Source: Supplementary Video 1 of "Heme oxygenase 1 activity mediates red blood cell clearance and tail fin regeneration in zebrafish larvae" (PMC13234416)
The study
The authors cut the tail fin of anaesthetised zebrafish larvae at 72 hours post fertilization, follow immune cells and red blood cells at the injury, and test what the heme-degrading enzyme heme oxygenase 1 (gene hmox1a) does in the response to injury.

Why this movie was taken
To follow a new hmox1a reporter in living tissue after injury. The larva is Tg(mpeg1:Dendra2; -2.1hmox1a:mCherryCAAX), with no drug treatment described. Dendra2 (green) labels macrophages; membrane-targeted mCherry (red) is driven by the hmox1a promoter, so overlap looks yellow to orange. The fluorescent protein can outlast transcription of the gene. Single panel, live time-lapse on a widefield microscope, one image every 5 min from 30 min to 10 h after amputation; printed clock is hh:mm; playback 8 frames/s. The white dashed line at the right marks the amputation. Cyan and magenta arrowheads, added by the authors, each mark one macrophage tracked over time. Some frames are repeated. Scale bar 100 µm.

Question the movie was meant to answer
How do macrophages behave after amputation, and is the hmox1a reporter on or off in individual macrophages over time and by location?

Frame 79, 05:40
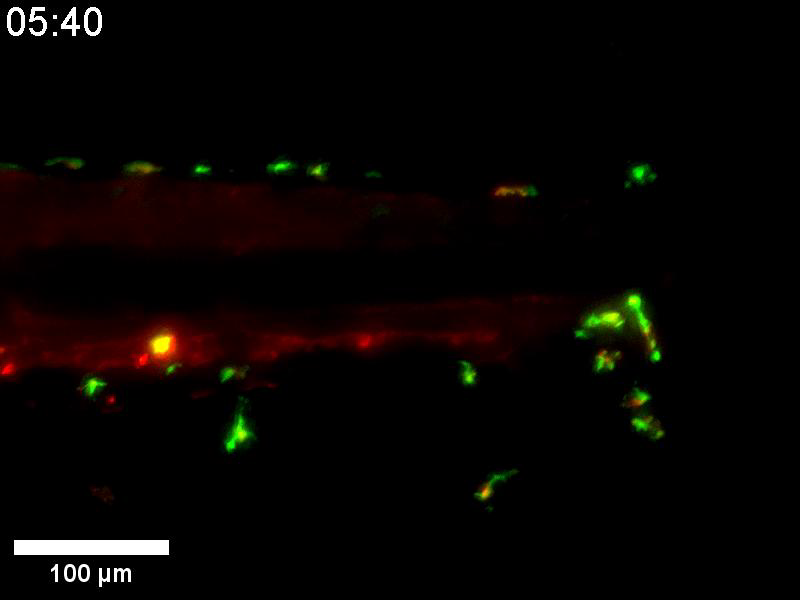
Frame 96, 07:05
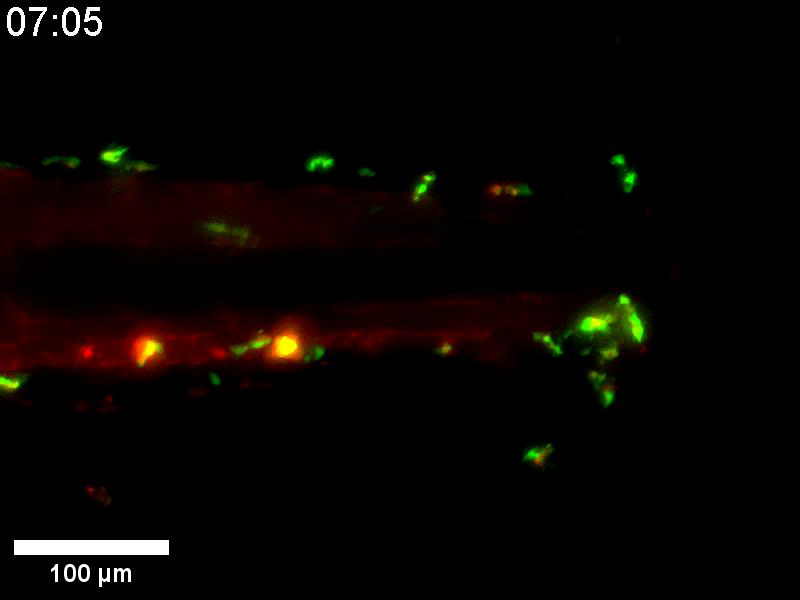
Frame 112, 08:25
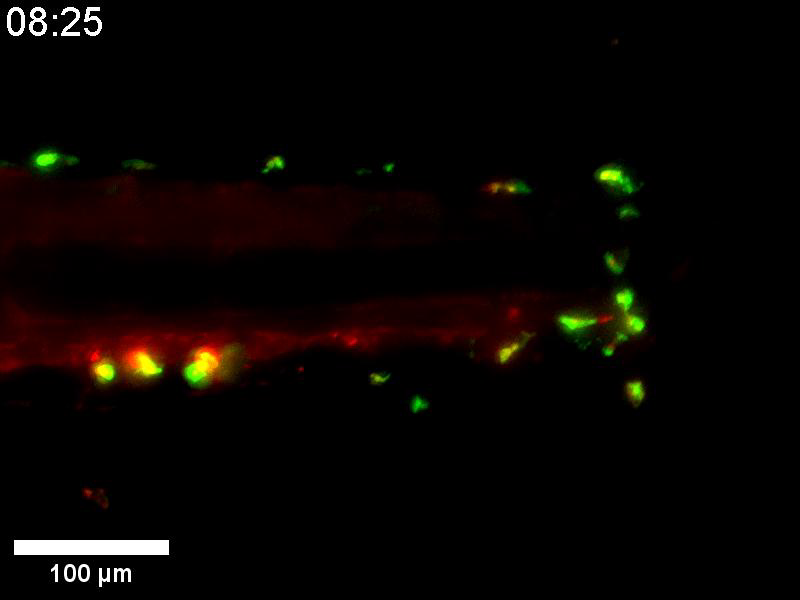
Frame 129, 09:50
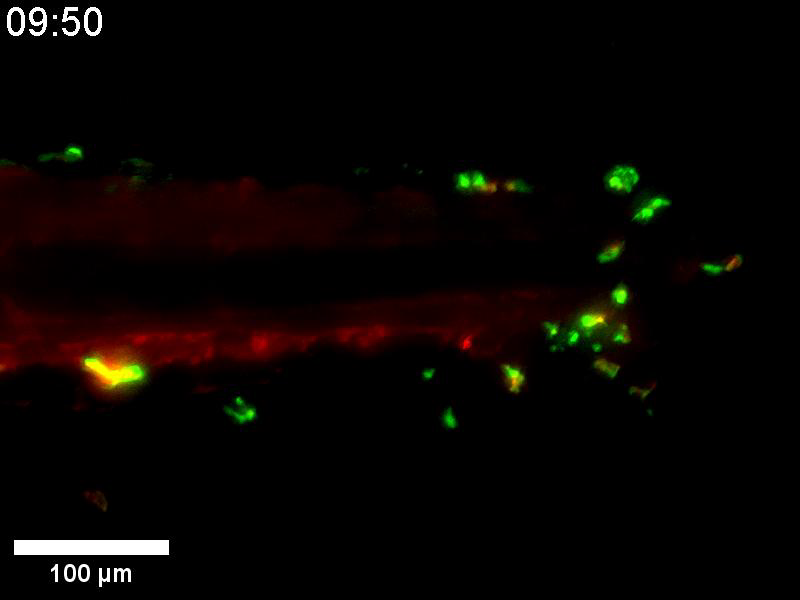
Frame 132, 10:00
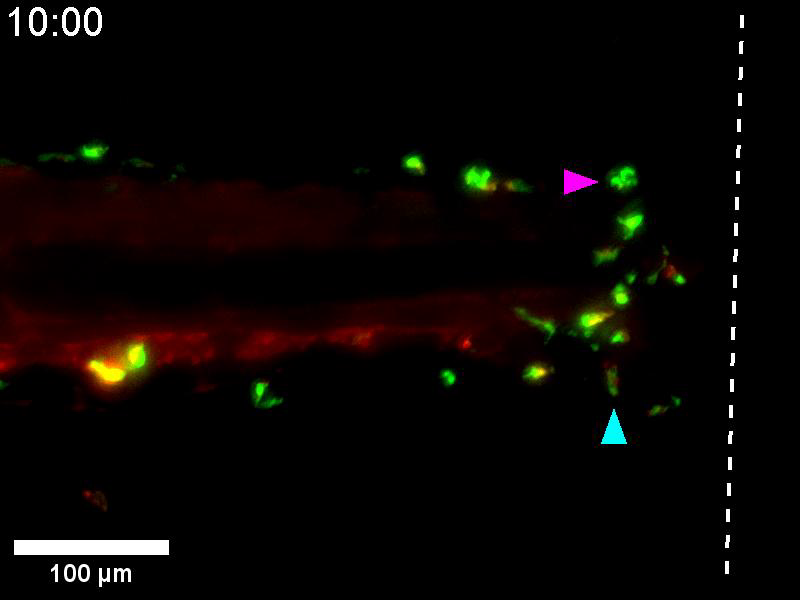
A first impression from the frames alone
A migrating macrophage loses most of its mCherry in about 20 min while keeping Dendra2. The dual-signal arrival is bright in both channels until about 09:00, then essentially Dendra2-only from about 09:20 to 10:00. Membrane mCherry normally outlasts transcription by hours, so promoter shutdown alone should not cause this. Possible causes are expulsion, degradation or transfer of an mCherry-rich compartment, or an identity swap. In favour of a swap, the cell overlaps a Dendra2-only neighbour, and a mCherry-bearing cell is seen beyond the stump by 09:25. If the marker changed cells, the apparent reporter 'off' call fails. If it did not, fast disposal of the labelled compartment is new.

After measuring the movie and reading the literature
"Reporter-losing" macrophage may be a mix-up with its neighbour
One macrophage seems to lose its red reporter in 20 minutes at a zebrafish wound, but it is touching a green-only neighbour and its own green fades with the red, so the cell seen at the end may well be the neighbour.

This is one event in one larva, and the decisive test, raw z-stacks or a tag unique to each cell, cannot be run on the published movie. A brightness test also came out partly against my reading, as stated below.

A macrophage carrying both labels reaches the dorsal edge of the cut tail and, within about 20 minutes, its red hmox1a reporter seems to vanish. The drop is real: red over the cluster is near 380 until 08:55 and about 50 by 09:20. A nearby reporter-positive macrophage, pigment and muscle keep their red, and the image does not drift.

The claim that the cell keeps its Dendra2 is not confirmed. The arrival touches a green-only macrophage that was already at this margin. While the red disappears, the arrival's side of the pair loses about nine tenths of its green, whichever way the pair is divided, and the neighbour's side persists. The final object lies within the neighbour's range of positions. Twice earlier, the incoming track dimmed sharply in red within five minutes, with green also falling, and a weak red signal returns briefly at 09:50. The likeliest reading is that the arrival left focus, was covered or was lost, and the neighbour inherited the arrowhead.

Three things speak against this. The final object is greener than the neighbour was in the preceding three hours in 8 of 11 frames; some green returns on the arrival's side with little red; and no red cell is seen leaving. I therefore hold it at about 55%. Uptake of a dying arrival by the neighbour (18%) and true disposal of the red compartment by one living cell (15%) remain open; neither mechanism was tested. The first reader's candidate, the red cell beyond the stump, can be followed from the ventral side, with one faint step.

The paper uses this very cell, at two time points, as its one example of a macrophage that 'lost hmox1a expression while at the injury site', and suggests that such loss could explain fewer positive cells at 24 hours. It does not show the transition or the neighbour, though it warns that the protein may persist. Green-only macrophages are about 19% of the tail population in uninjured larvae. Another membrane reporter stays visible in wound macrophages at 26 hours, and track switching at collisions is a known hazard.

What remains is a caution about one published example. The population counts in Fig. 2E do not depend on it.

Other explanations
1) A dies or breaks up and is taken up by B, about 18%. For: A rounds at frame 120, shrinks, leaves an orange dot (121-122) and a small particle; the final object is brighter than B was and lobed. Against: no death marker; mCherry usually survives acidic compartments better than green proteins (established knowledge), so red should have lasted. 
2) A stays and disposes of its mCherry compartment, about 15%. For: green returns on A's side without much red, and no red cell is seen leaving. Against: A's side lost about 90% of its green with the red by frame 123, and some red returned. 
3) A walks to the distal position, the first reader's swap, about 5%. Against: a red cell is followed from the ventral stump, (651,344) in 117, (693,364) in 121, (691,341) in 123, while A's red is still at (613,182) through 122. Caveat: it is faint in 123 (unmixed red 16), reappears at (677,283) with red 261 in 124, a 36 um step not continuously seen, and 261 is close to A's lost red. 
4) Promoter shutdown alone, bleaching, channel loss or other, about 7%. Controls stay bright.

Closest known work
Nearest: PMC13234416 (opened): same cell, same loss, two time points. Left as new: only the timing of the loss, the touching green-only neighbour and the doubt over identity. PMC3758287 (opened): track switches and disappearances after collisions of zebrafish phagocytes are a known tracking hazard; no reporter switch-off studied. PMC4521581 (opened): tnfa:eGFP-F wound macrophages still fluoresce at 26 hpa although tnfa transcripts fall; shows a membrane reporter persisting, not a fast loss. PMC4509513 (opened): macrophages phagocytose dead infected macrophages; infection, not a sterile wound. PMC13253326 (abstract only): macrophage sampling of living cells; not compared in detail. Searches: checks.

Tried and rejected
Bleaching, channel loss, stage drift: rejected. Repeated frames: none in 100-131; 132-139 are one held image with overlay. Departing red object at 6x red gain: only a faint dot; the neighbour at (660,200) has red 0.10-0.13 of green, near bleed-through for a partly saturated cell. Watershed artefact: rejected, the fixed split agrees. Neighbour brightness as proof of identity: failed, 8 of 11 frames too bright. Automatic search for other fast losses: too error-prone.

